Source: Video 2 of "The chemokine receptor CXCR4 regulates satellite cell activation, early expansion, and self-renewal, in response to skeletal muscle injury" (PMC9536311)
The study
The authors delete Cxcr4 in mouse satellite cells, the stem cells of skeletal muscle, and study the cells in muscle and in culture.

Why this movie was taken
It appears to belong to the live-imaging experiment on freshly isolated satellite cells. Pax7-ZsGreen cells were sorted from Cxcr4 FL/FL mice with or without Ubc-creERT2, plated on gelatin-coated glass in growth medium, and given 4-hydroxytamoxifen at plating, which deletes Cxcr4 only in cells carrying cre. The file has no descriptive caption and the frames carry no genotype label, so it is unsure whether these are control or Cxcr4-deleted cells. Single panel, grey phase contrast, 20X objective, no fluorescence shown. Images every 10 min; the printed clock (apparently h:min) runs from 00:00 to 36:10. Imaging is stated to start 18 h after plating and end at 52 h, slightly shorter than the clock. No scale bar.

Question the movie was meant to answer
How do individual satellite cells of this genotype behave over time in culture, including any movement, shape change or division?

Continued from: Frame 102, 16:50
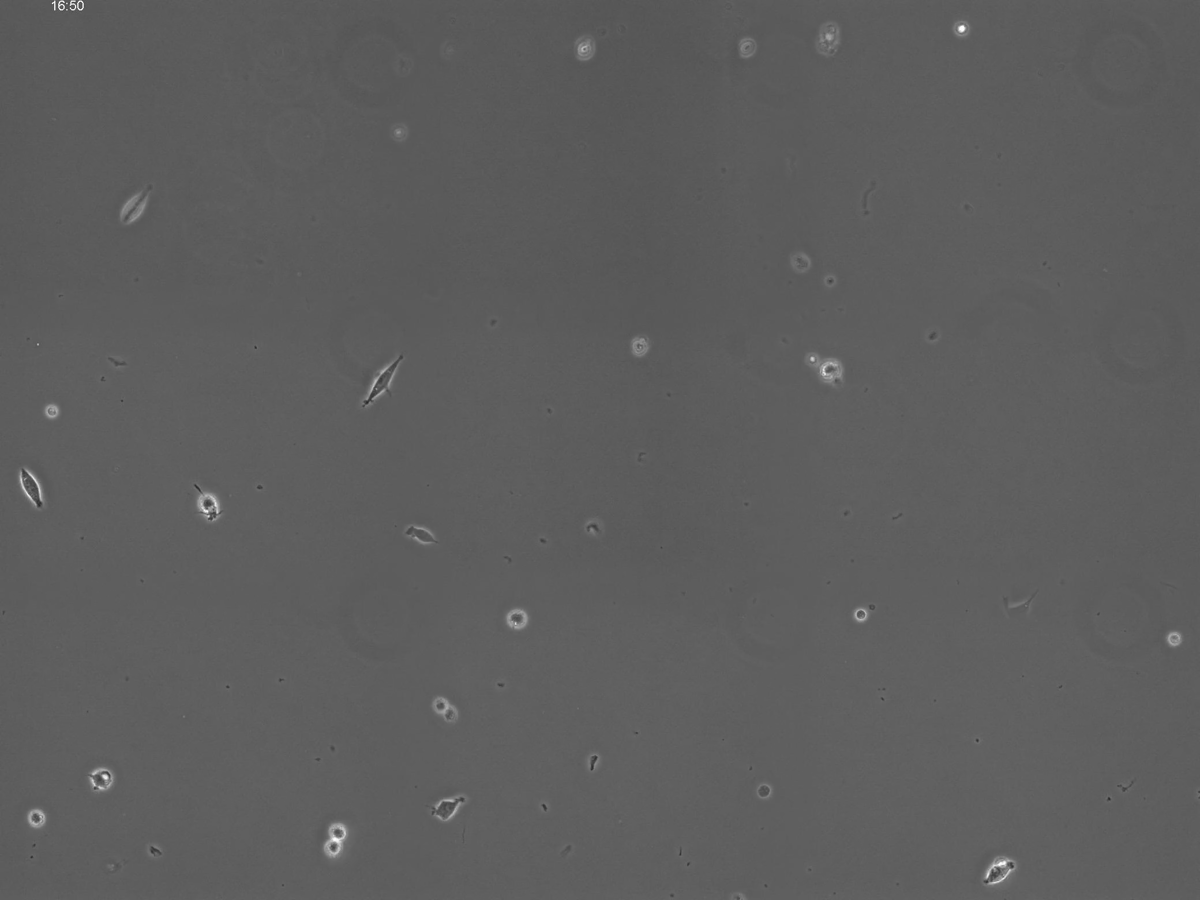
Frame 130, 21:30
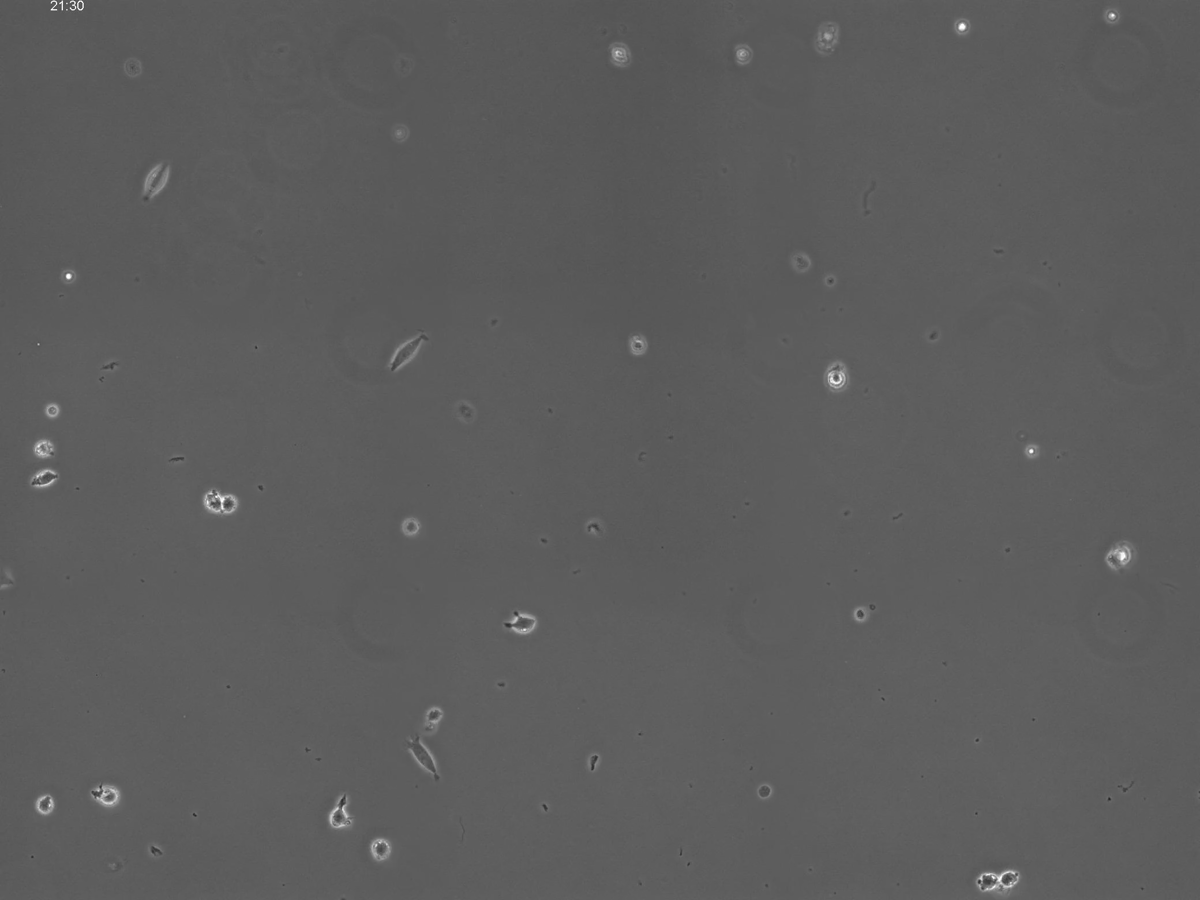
The satellite cells have entered a cluster of probable first divisions, about 34 to 39 h after plating, consistent with slow exit from quiescence. The bottom-left doublet settles the earlier candidate: its two bodies stay close for hours, then move apart, and one extends a process by 21:30. The left-edge spindle gives a clearer sequence, turning smooth and round at 19:20–19:30 and into two cells by 19:40, each about four-fifths of the mother's diameter and so roughly half its volume; they then separate and one re-elongates. The right-edge cell does the same, round from about 20:10 and a doublet at 20:40. The bottom-right cell, which already carried its small partner, rounds by 19:20 and cleaves into two similar cells by 19:50, with the small body still attached. The central-left cell becomes two adherent cells by about 20:50.

That central-left cell was mostly round for hours beforehand but still put out brief processes until 19:40; only the last 40 minutes or so were smooth and round. Long-lasting, ruffled rounding is therefore a poor mitotic marker, whereas a short smooth phase is a better one.

Other cells cycle shape without dividing: the lower one rounds, then becomes a spindle beside the older pair. The tiny loose body has left the right-of-centre cell.

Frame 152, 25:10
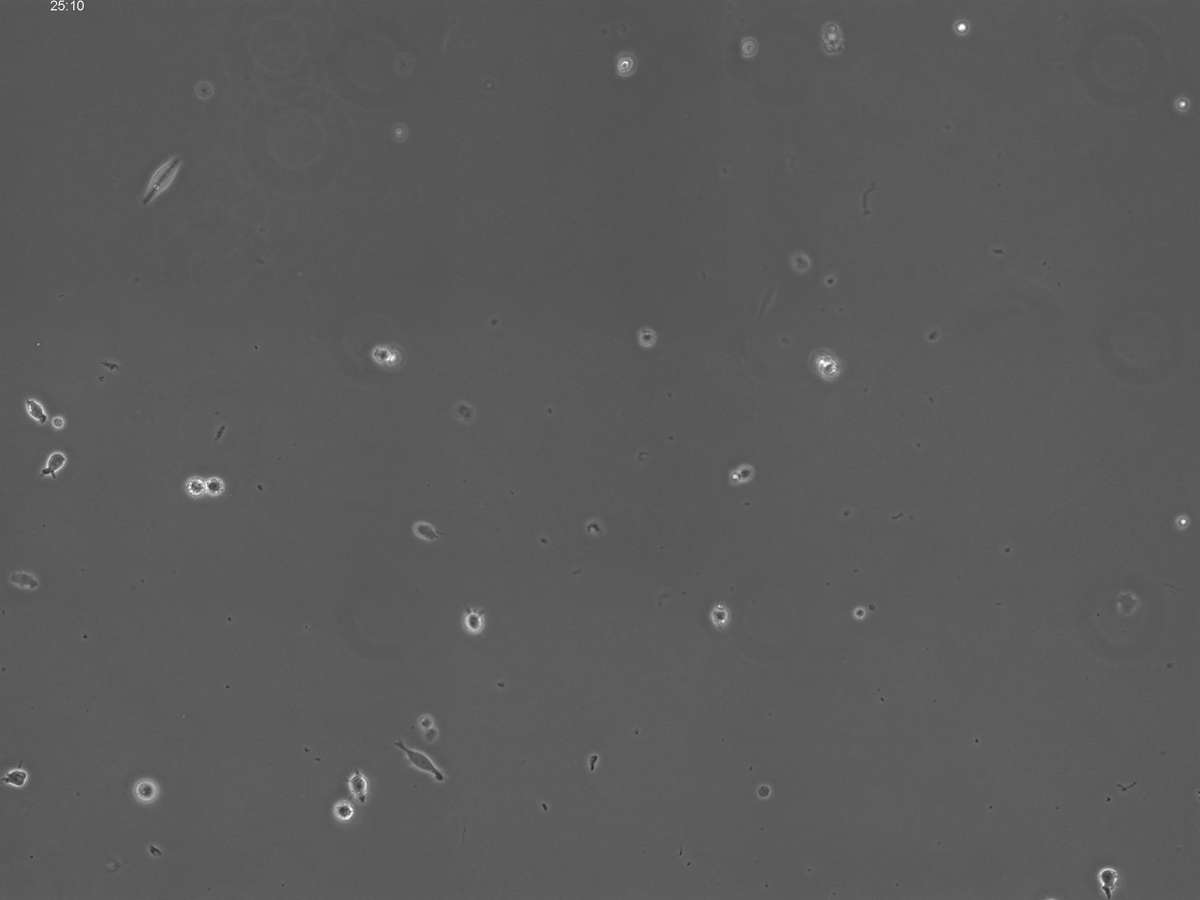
The satellite cell population is still entering division one cell at a time, now about 40 to 43 h after plating, while earlier sister cells disperse. The bottom-right pair confirms its candidate division: both cells part, come close again, then crawl apart, one trailing a short tail. The right-edge sisters also part by 22:40, then thin until barely visible. The left-edge sisters cycle independently between round and spindle, so shared ancestry does not synchronise their cytoskeletons. The central-left pair instead stays in contact, one cell elongating at 24:00 and rounding again, probably held by cell–cell adhesion.

The right-of-centre cell gives a good new case: it is smooth and round from 22:30 to 23:40 and becomes two similar bodies at 23:50, which stay overlapped. The long central spindle is rounded by 22:40, puts out a tail at 24:20, rounds again and becomes a touching doublet at 25:00, another probable division. A different lower-left cell, not yet seen to divide, has been round since about 24:00 and may be nearing mitosis, though rounding alone cannot show that.

The two close cells at the lower edge are the sisters from the bottom-left division, back beside each other after separating. Two bodies reach the middle right between 23:20 and 24:00, probably by drift or settling, so I cannot assign their parentage.

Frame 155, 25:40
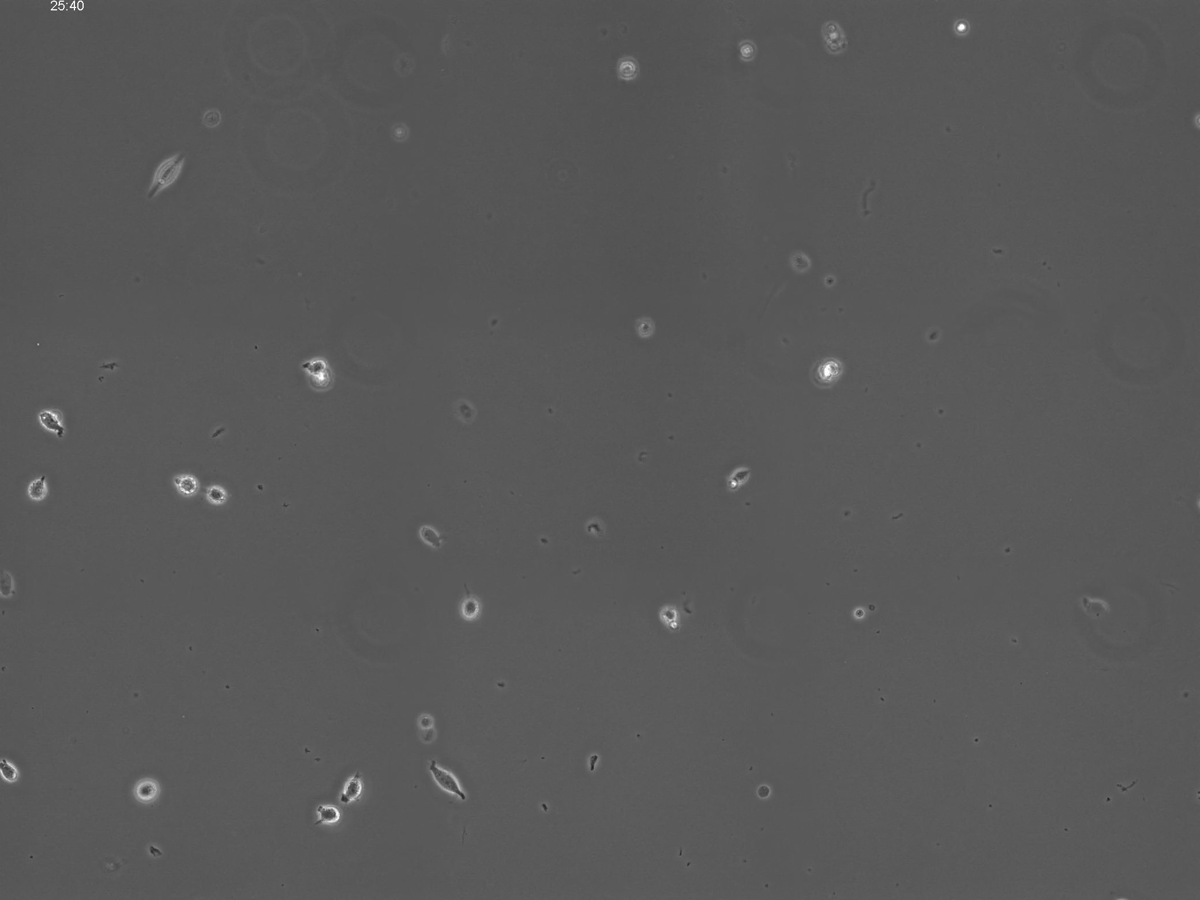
The division candidates now begin to sort themselves out. The central-left pair, joined since about 20:50 and still touching at 25:10, opens a clear gap by 25:40 as two similarly sized round cells, which supports completed cytokinesis followed by nearly five hours of adhesion. The new doublet from the long central spindle shifts several diameters toward them as one compact, bright unit, its two cells piled out of focus, consistent with strong cell–cell adhesion. The right-of-centre doublet also packs from two lobes back to a single rounded outline. Daughters can evidently overlap until they look like one cell, so a lost boundary does not disprove the division there. The round lower-left cell still has not divided.

Movement goes on in quick stretch-and-recoil cycles. The lower spindle extends a forked front at 25:20, shortens from the rear by 25:30, then re-elongates further along its axis, as expected when front adhesion is followed by actomyosin-driven rear release. The lower of the left-edge cells stretches, rounds up and then reverses its tail. A bottom-right sister crawls out of view, so its lineage ends here.

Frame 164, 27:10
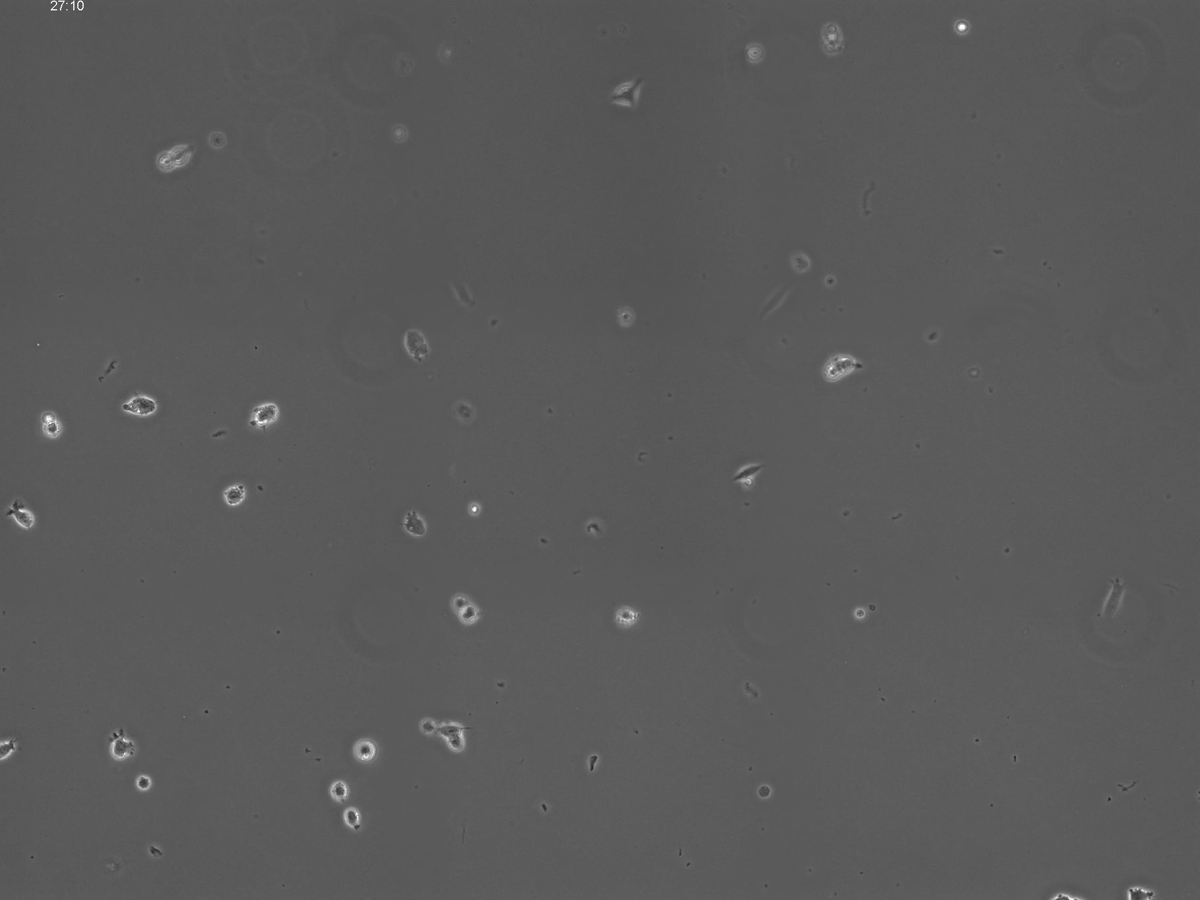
Divisions are now clustering, at about 44 to 45 h after plating, and one lineage starts its second round. The lower of the two bottom-left sisters is smooth and round by 26:00, two-lobed by 26:40 and two similar, separate cells at 27:10. This is strong evidence for cytokinesis, roughly 11 h after its mother divided; on cultured fibres the second cycle averages 10 h (PMC3157006). The other sister rounds up from 26:40. The lower spindle rounds at 26:10 and is paired by 26:30. The central cell goes from spindle to round to doublet by 27:10, too recent to confirm. The upper-left cell rounds at 25:50, is two-lobed by 26:20 and shows a seam at 27:10, a probable division whose halves have not parted.

The round lower-left cell becomes lobed at 26:00, then parts into a larger motile body, no smaller than before, and a small round one, joined by a thin thread at 27:00. It had not been seen to divide before, so this is either a very unequal first division or a shed fragment.

The separated central-left sisters crawl well apart, supporting their division. The doublet from the central spindle stretches into two end-to-end spindles, then compacts, still adherent. The right-of-centre pair opens into two lobes at 26:00 and packs into one elongated outline again.

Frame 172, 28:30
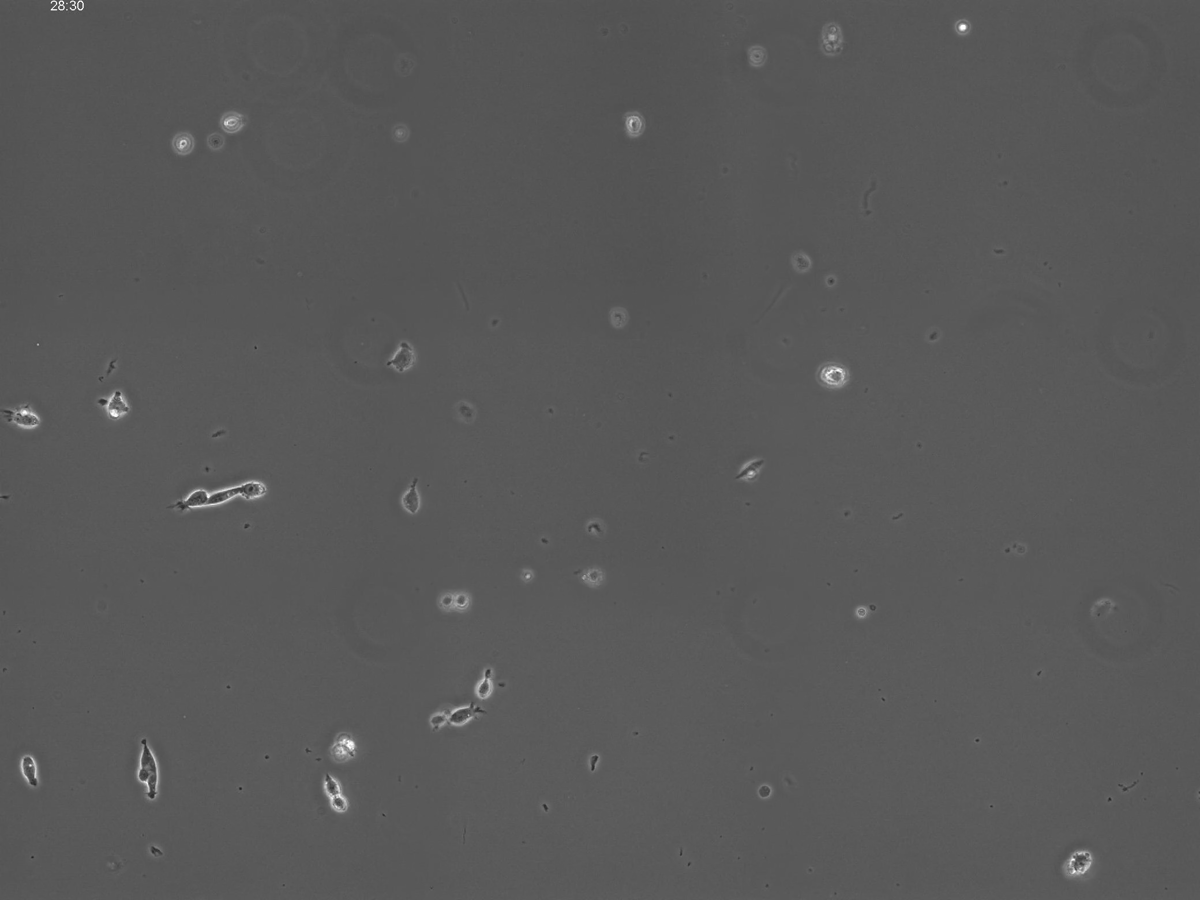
The satellite cells are now repeatedly separating and re-adhering, at about 45 to 46 h after plating. The upper-left cell with the seam lengthens and resolves into two similar round bodies by 27:50 that stay apart, so it has probably divided.

Contact alone is a poor sign of division. At mid-left, one central-left sister meets the still-compact doublet from the central spindle by 27:40, and all three align as one chain by 28:30, probably through cell–cell adhesion. Unrelated satellite cells also associate for long periods on fibres (PMC3157006). The two new bottom-left cells touch again as well. Their undivided aunt, the round cell above them, becomes lobed and granular from 27:50, which could be blebbing, early death or mitosis.

The larger lower-left cell returns to its small round partner and stretches alongside it, while that partner never spreads, more like a fragment than an equal daughter. The cluster below the central doublet, made of the older faint pair and the lower spindle's two daughters, opens into at least three cells, supporting division there, while the central doublet itself remains joined. The round cell to its right flattens, moves off and extends a thin process.

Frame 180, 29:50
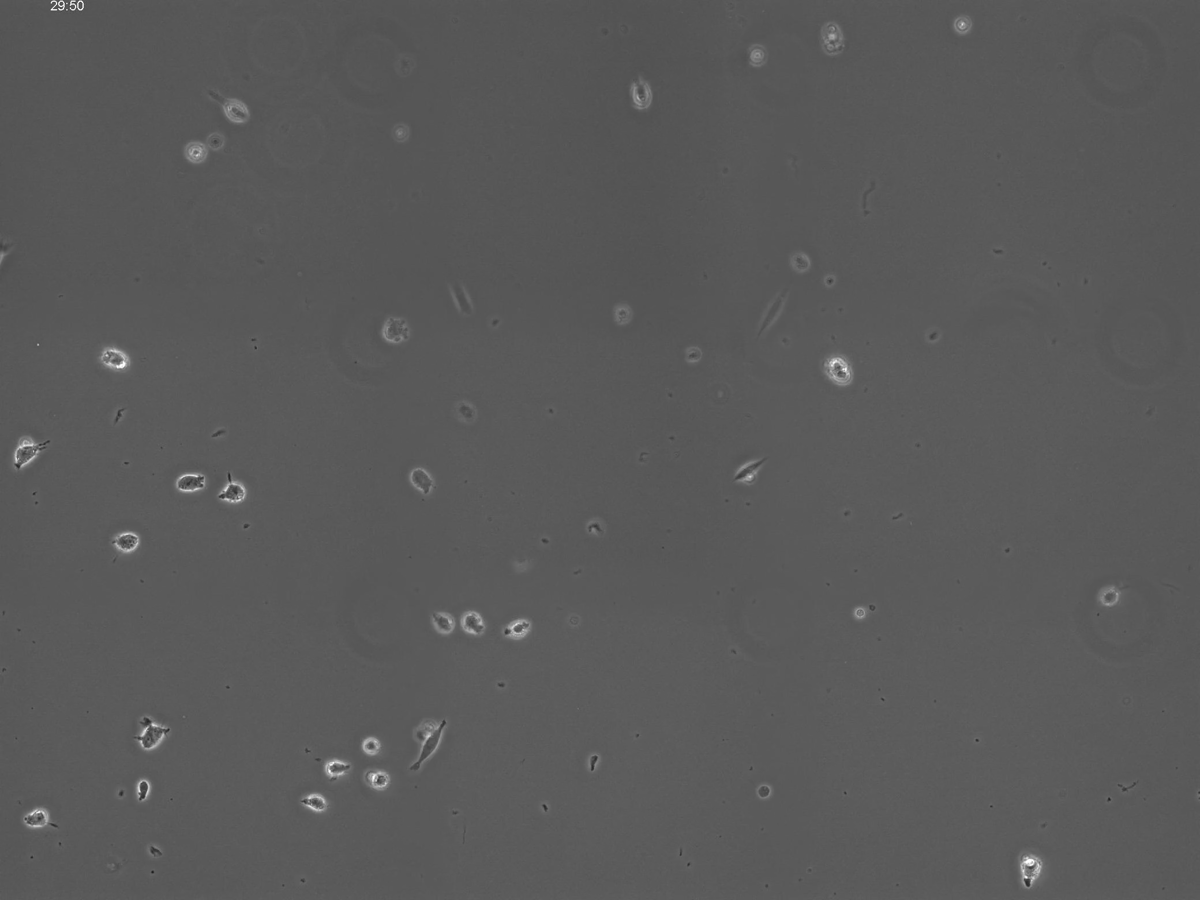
The satellite cells are still producing divisions, at about 46 to 48 h after plating, and the bottom-left lineage completes its second round. The lobed, granular sister becomes compact and bright at 28:40 and is two cells by 28:50, about 13 h after its mother divided and 2 h after its own sister did. Four similar small cells now descend from one founder, stay separate and extend short processes. This strongly favours mitosis, so I can drop early death as the explanation for the granular look, and it shows that sister cells keep independent cycle timing.

The mid-left chain breaks by 28:40. Its left component becomes two-lobed and resolves into two cells by 29:30, leaving three in all. These two are most simply the central spindle's daughters coming apart after more than four hours of adhesion, so no new division is needed.

The central doublet opens by about 29:30, and a cell that has crawled up from the cluster below lines up with it, making three clear cells by 29:40. The fainter body nearby is the cell from the right, arriving in a strongly flattened state. The small lower-left partner separates again and becomes elongated, so it may be a viable small cell rather than debris. One upper-left sister grows a tail.

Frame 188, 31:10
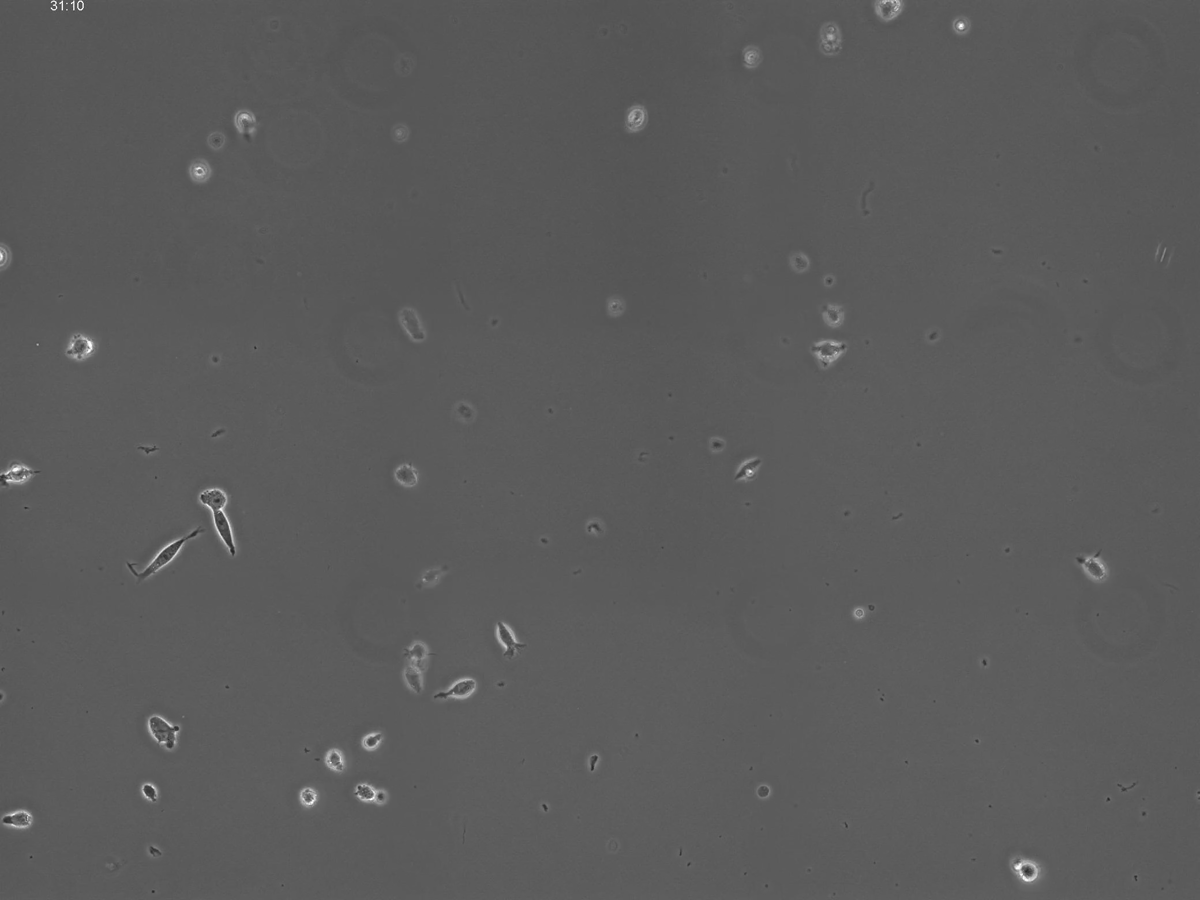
The satellite cells now alternate quickly between gripping one another and stretching along the substrate, at about 48 to 49 h after plating. The mid-left pair touches by 30:00, packs into one outline at 30:20, then reopens, and by 31:10 one cell is round and capping a spindle. Merging that reverses points to cell–cell adhesion and overlap rather than fusion. Their neighbour extends, recoils and becomes a long fork-ended spindle, while the larger bottom-left cell elongates until 31:00, then shortens.

The right-of-centre pair lengthens at 30:20, opens at 30:30 and is two similar round cells by 30:50; the lower then begins to spread. Two bodies have been visible there on and off since 23:50, so this is most likely the late separation of those sisters rather than a fresh division.

A lower spindle with another body riding on it rounds, re-extends and crawls up to the small round central cell, forming a pair by contact. The bottom-right cell is smooth and round from 30:20, with a small body attached, and may be entering mitosis. One of the four cells of the bottom-left lineage gains a smaller attached body, perhaps a bleb or fragment. The small partner of the larger bottom-left cell stays compact.

